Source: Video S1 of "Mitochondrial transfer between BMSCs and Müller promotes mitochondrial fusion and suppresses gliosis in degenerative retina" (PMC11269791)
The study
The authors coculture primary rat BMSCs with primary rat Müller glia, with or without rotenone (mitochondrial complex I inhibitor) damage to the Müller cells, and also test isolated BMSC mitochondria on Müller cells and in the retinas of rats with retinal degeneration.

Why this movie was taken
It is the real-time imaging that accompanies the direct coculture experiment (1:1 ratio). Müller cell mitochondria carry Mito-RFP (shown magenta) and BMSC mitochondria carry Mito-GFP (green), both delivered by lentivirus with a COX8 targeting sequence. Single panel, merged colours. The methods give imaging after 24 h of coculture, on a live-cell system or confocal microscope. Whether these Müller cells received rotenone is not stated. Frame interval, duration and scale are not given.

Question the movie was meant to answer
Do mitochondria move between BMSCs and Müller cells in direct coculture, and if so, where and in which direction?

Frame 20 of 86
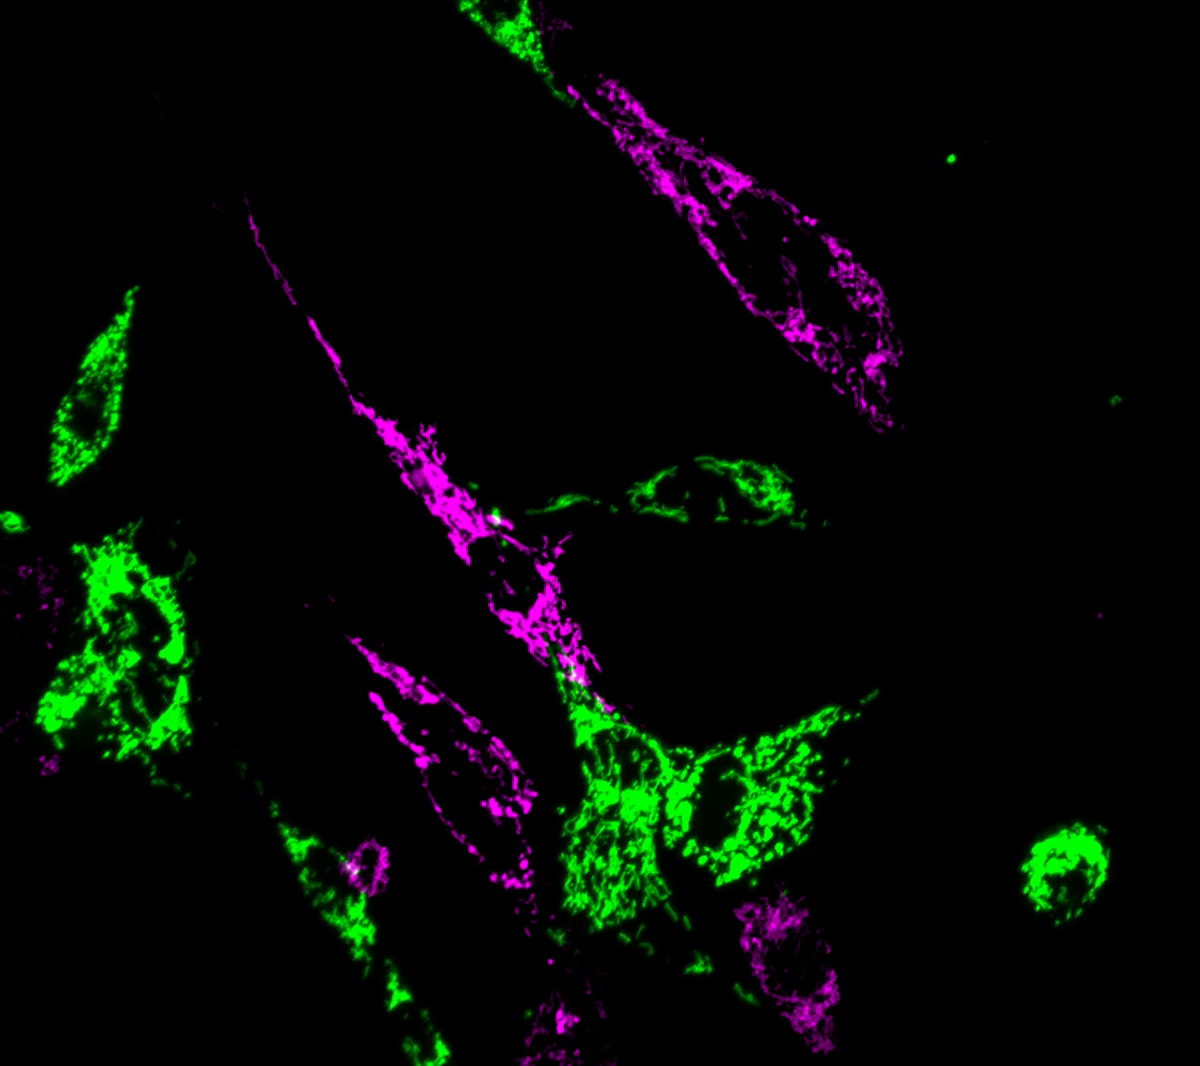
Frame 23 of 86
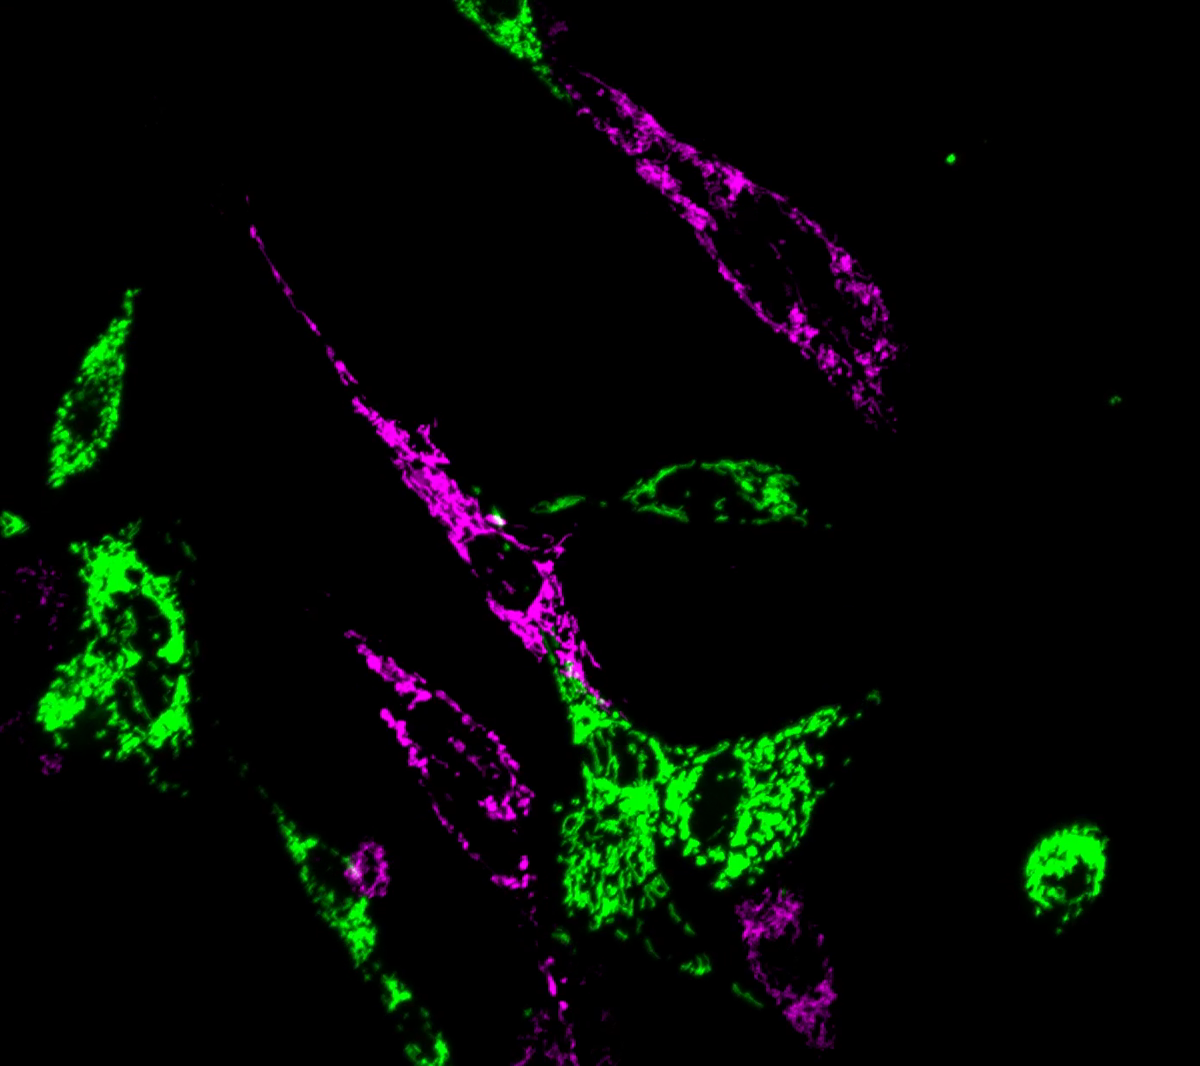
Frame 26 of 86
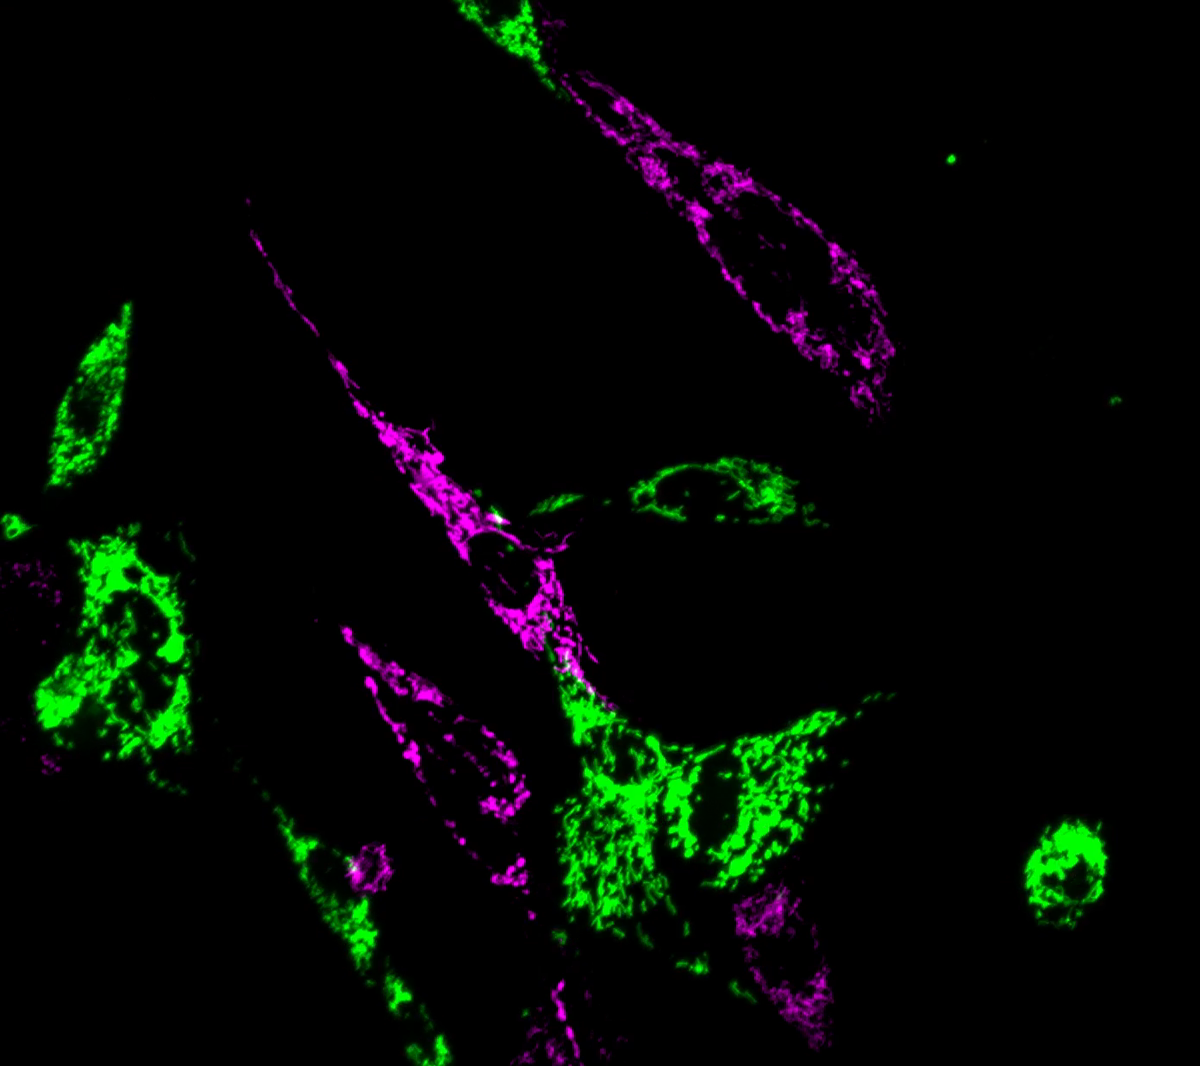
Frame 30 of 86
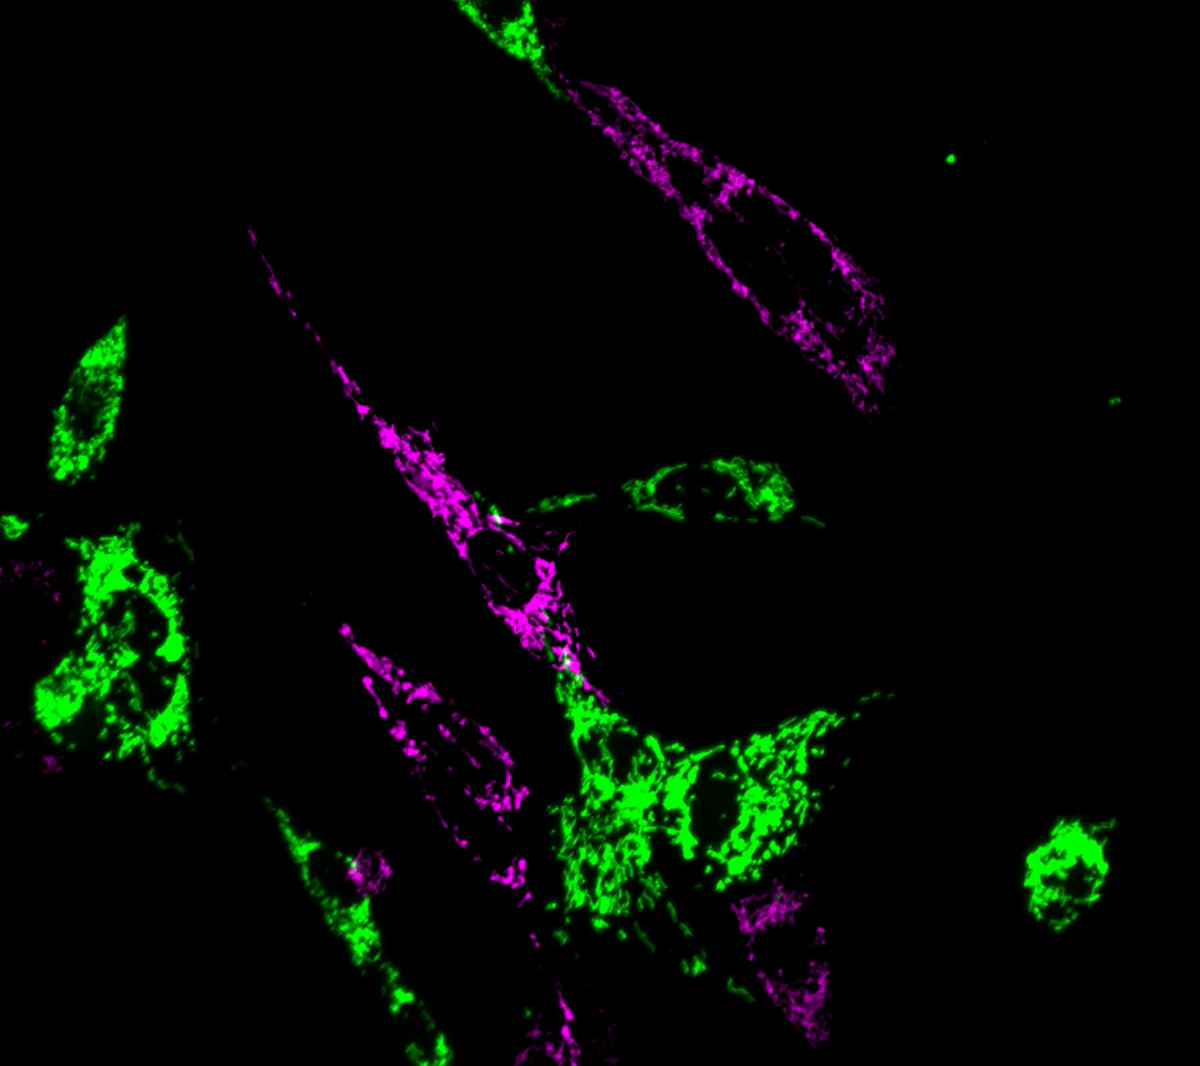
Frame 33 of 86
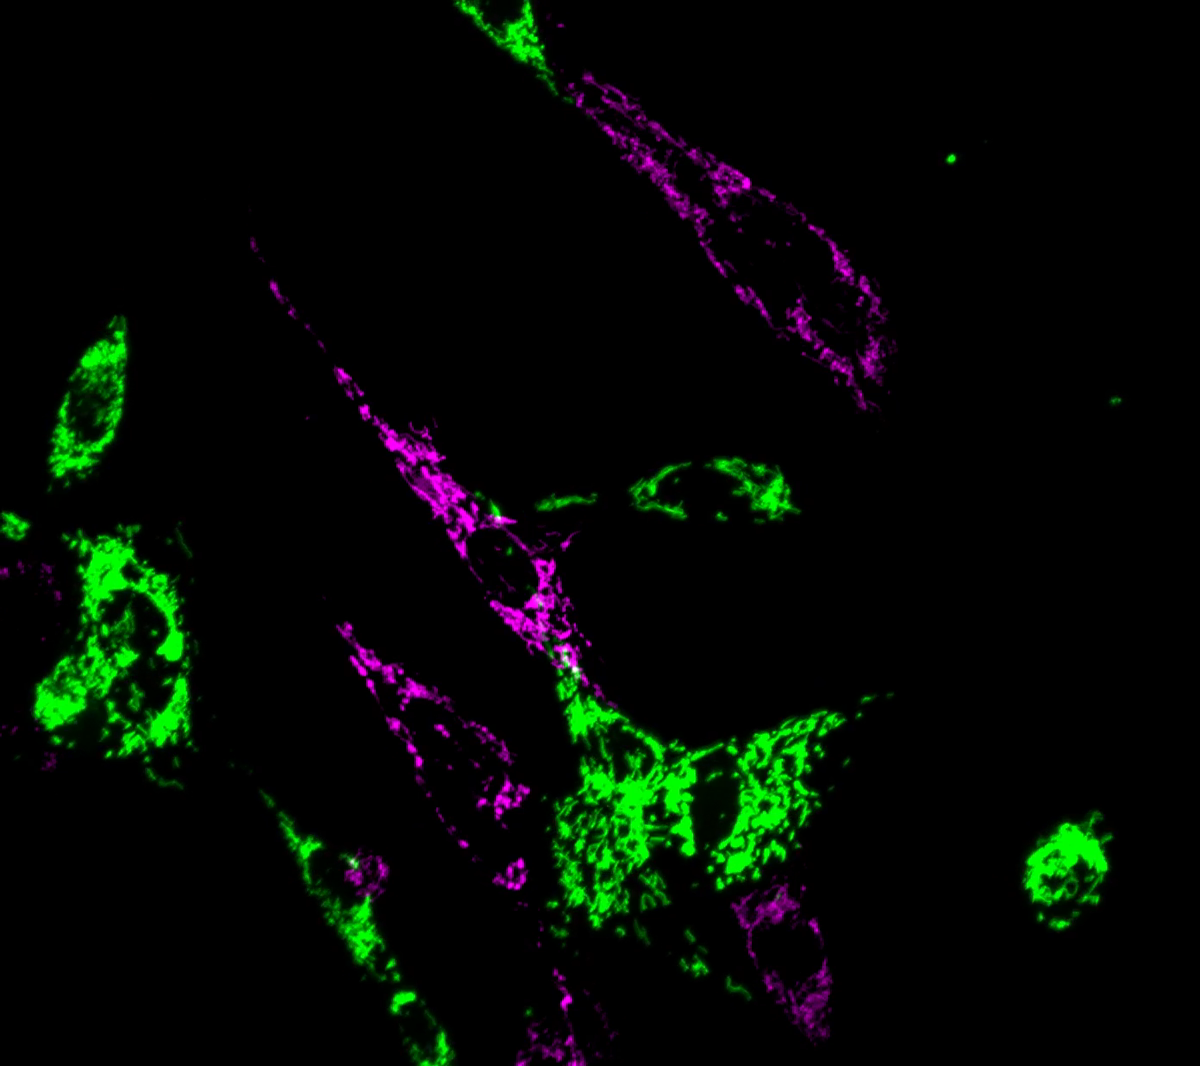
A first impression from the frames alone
One BMSC mitochondrion is drawn out, separates and travels to the Müller nucleus. Seen: a thin Mito-GFP tubule grows from the BMSC tip cluster (frames 19, 43, 20 in recording order) and is a separate rod by frame 21. It passes a stationary Mito-GFP rod, pauses, and reaches the nuclear edge by frame 33. Nearby Müller mitochondria move little. Known: motors can pull thin tubules from mitochondria, and fission can release them. Inference: this is directed organelle export into the Müller cell, or transport inside a BMSC process stacked on it. Most evidence for transfer is end-point, so following one organelle from its donor cluster is valuable. The membrane crossing itself is not shown.

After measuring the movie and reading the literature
Mitochondrion pinches off and moves toward glial nucleus
In one event in one movie, a stem cell's mitochondrion grew a thin finger that pinched off and moved in starts and stops to the edge of a touching glial cell's nucleus; whether it was inside the glial cell or in a stem-cell process stacked on it was not tested.

What cannot be tested comes first: this movie has no membrane label, no cytosol label and no z data, so it cannot show whether any mitochondrion crossed into the glial cell. What follows rests on one complete event in one movie.

A stem cell (BMSC, green mitochondria) touches a Müller glial cell (magenta mitochondria) with its narrow tip. The file repeats one recording about 3.5 times; sorting by RFP decay leaves 29 unique points, about a minute apart if Fig 1A's clock applies.

The first reader's observation holds. At t10 the tip has no prong. Over t11-t14 a thin, dim tubule grows from a bright mitochondrion; its neck dims at t14 and t15 and a clear gap follows at t16. A frame may be missing just there. The free rod passes a stationary green rod, halts and slips back slightly, then moves on to the edge of the Müller nucleus, 51 px from where it broke off, or 43 px relative to the stationary rod. Its summed fluorescence and length are nearly constant and the stationary rod's brightness is steady, so this is one organelle rather than several passing through focus. Müller mitochondria nearby move far less. A second prong forms at the same site in the last three points and has not detached when the recording ends. At a second Müller contact no outgrowth was seen.

Tubulation then fission is the best reading, and the same sequence is known inside single cells as tail-autotomy fission. Export is weaker. Green signal lay beyond the contact from the start, and the paper's 3D movie shows a green strand along a Müller process in another field. That favours a stacked BMSC process, but only slightly: the slit in the magenta signal lies beside the stationary rod, not on it, and fades, while the moving rod's own path was not depleted.

The source paper shows this rod in Fig 1A7 and A8, but by my reading its A5 and A6 arrows sit on a bead and on the stationary rod. The figure therefore joins several organelles into one journey. The passages read mention neither outgrowth nor fission of donor mitochondria. Donor fission has been tied to transfer elsewhere by Drp1 knockdown and MSC mitochondria have been filmed moving toward ocular cells. What is left as new is one well-followed case at this contact. A membrane label on each cell with fast z-stacks would decide the location.

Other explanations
(1) Export into Müller cytoplasm by local fusion or an open bridge: about 35%. FOR: overlap with Müller mitochondria, arrival at the nucleus, the paper reports fusion and TNTs in such cultures. AGAINST: no membrane or cytosol label, no visible mixing of networks, rod/ring RFP scatters around 1.
(2) Ordinary mitochondrial traffic within a BMSC, unrelated to export: this overlaps with the preferred location. FOR: in a lower-left BMSC, with no Müller signal in the crop, small green pieces also come and go between clusters (by eye, not tracked).
(3) Never joined: a separate rod sliding out of the saturated cluster, about 15%. AGAINST: continuous thin prong for about four points before the neck dims.
(4) Different organelles entering focus, about 5%. AGAINST: gradual growth, conserved total and length, steady neighbour.
(5) Drift, splice or loop artefact, under 2%: looping is real but the order is recoverable, and motion remains relative to the stationary rod.
(6) Passive carriage by Müller movement: rejected.

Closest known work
NEAREST: PMC10998583 (opened, passages): 'tail-autotomy fission', a thin tubule protrudes and disconnects, about 6-14% of fissions, driven by pulling force. Same sequence; there inside single cells, in several lines. Left as new: one such event at a BMSC-Müller contact, with the daughter followed to the glial nucleus.
PMC11269791 (source, passages and figures): same event at four times; no outgrowth or fission, arrows on different organelles.
PMC7478960 (opened, passages): KIF5B-driven dynamic tubulation; intracellular, described as independent of fission.
PMC7330858 (opened, passages): COX8-GFP MSC mitochondria filmed streaming toward corneal endothelial cells, TNT based; other recipient, no donor fission in passages read.
PMC13114792 (opened, passages): macrophage-to-BMSC transfer depends on donor Drp1, with a 10-min live video of integration; links fission to export, but the passages do not describe release of one organelle from the donor network.
PMC10598779 (opened, passages): mitochondria moving in TNTs between glioma cells.
PMC3572044 (search hit only, not opened): MSC-cardiomyocyte contact modes.

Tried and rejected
Drift, focus and loop tests did not remove the event. Motion relative to the stationary rod confirmed travel (43 px), but automatic segmentation of that rod failed at t7-8, t10 and t12-14, when it merges with the cluster, and its centroid is threshold-biased at t15-t20, so those steps are approximate. An RFP-poor lane ahead of the moving rod: not found. An RFP-poor sleeve centred on the stationary rod: the slit is off-centre and fades. RFP gain in the rod: none consistent. Same event at a second contact (upper BMSC, every second time point, by eye): a green dot shifts near the contact, no outgrowth seen. Literature searches for live donor fission before transfer: no direct match, limited to titles and abstracts.

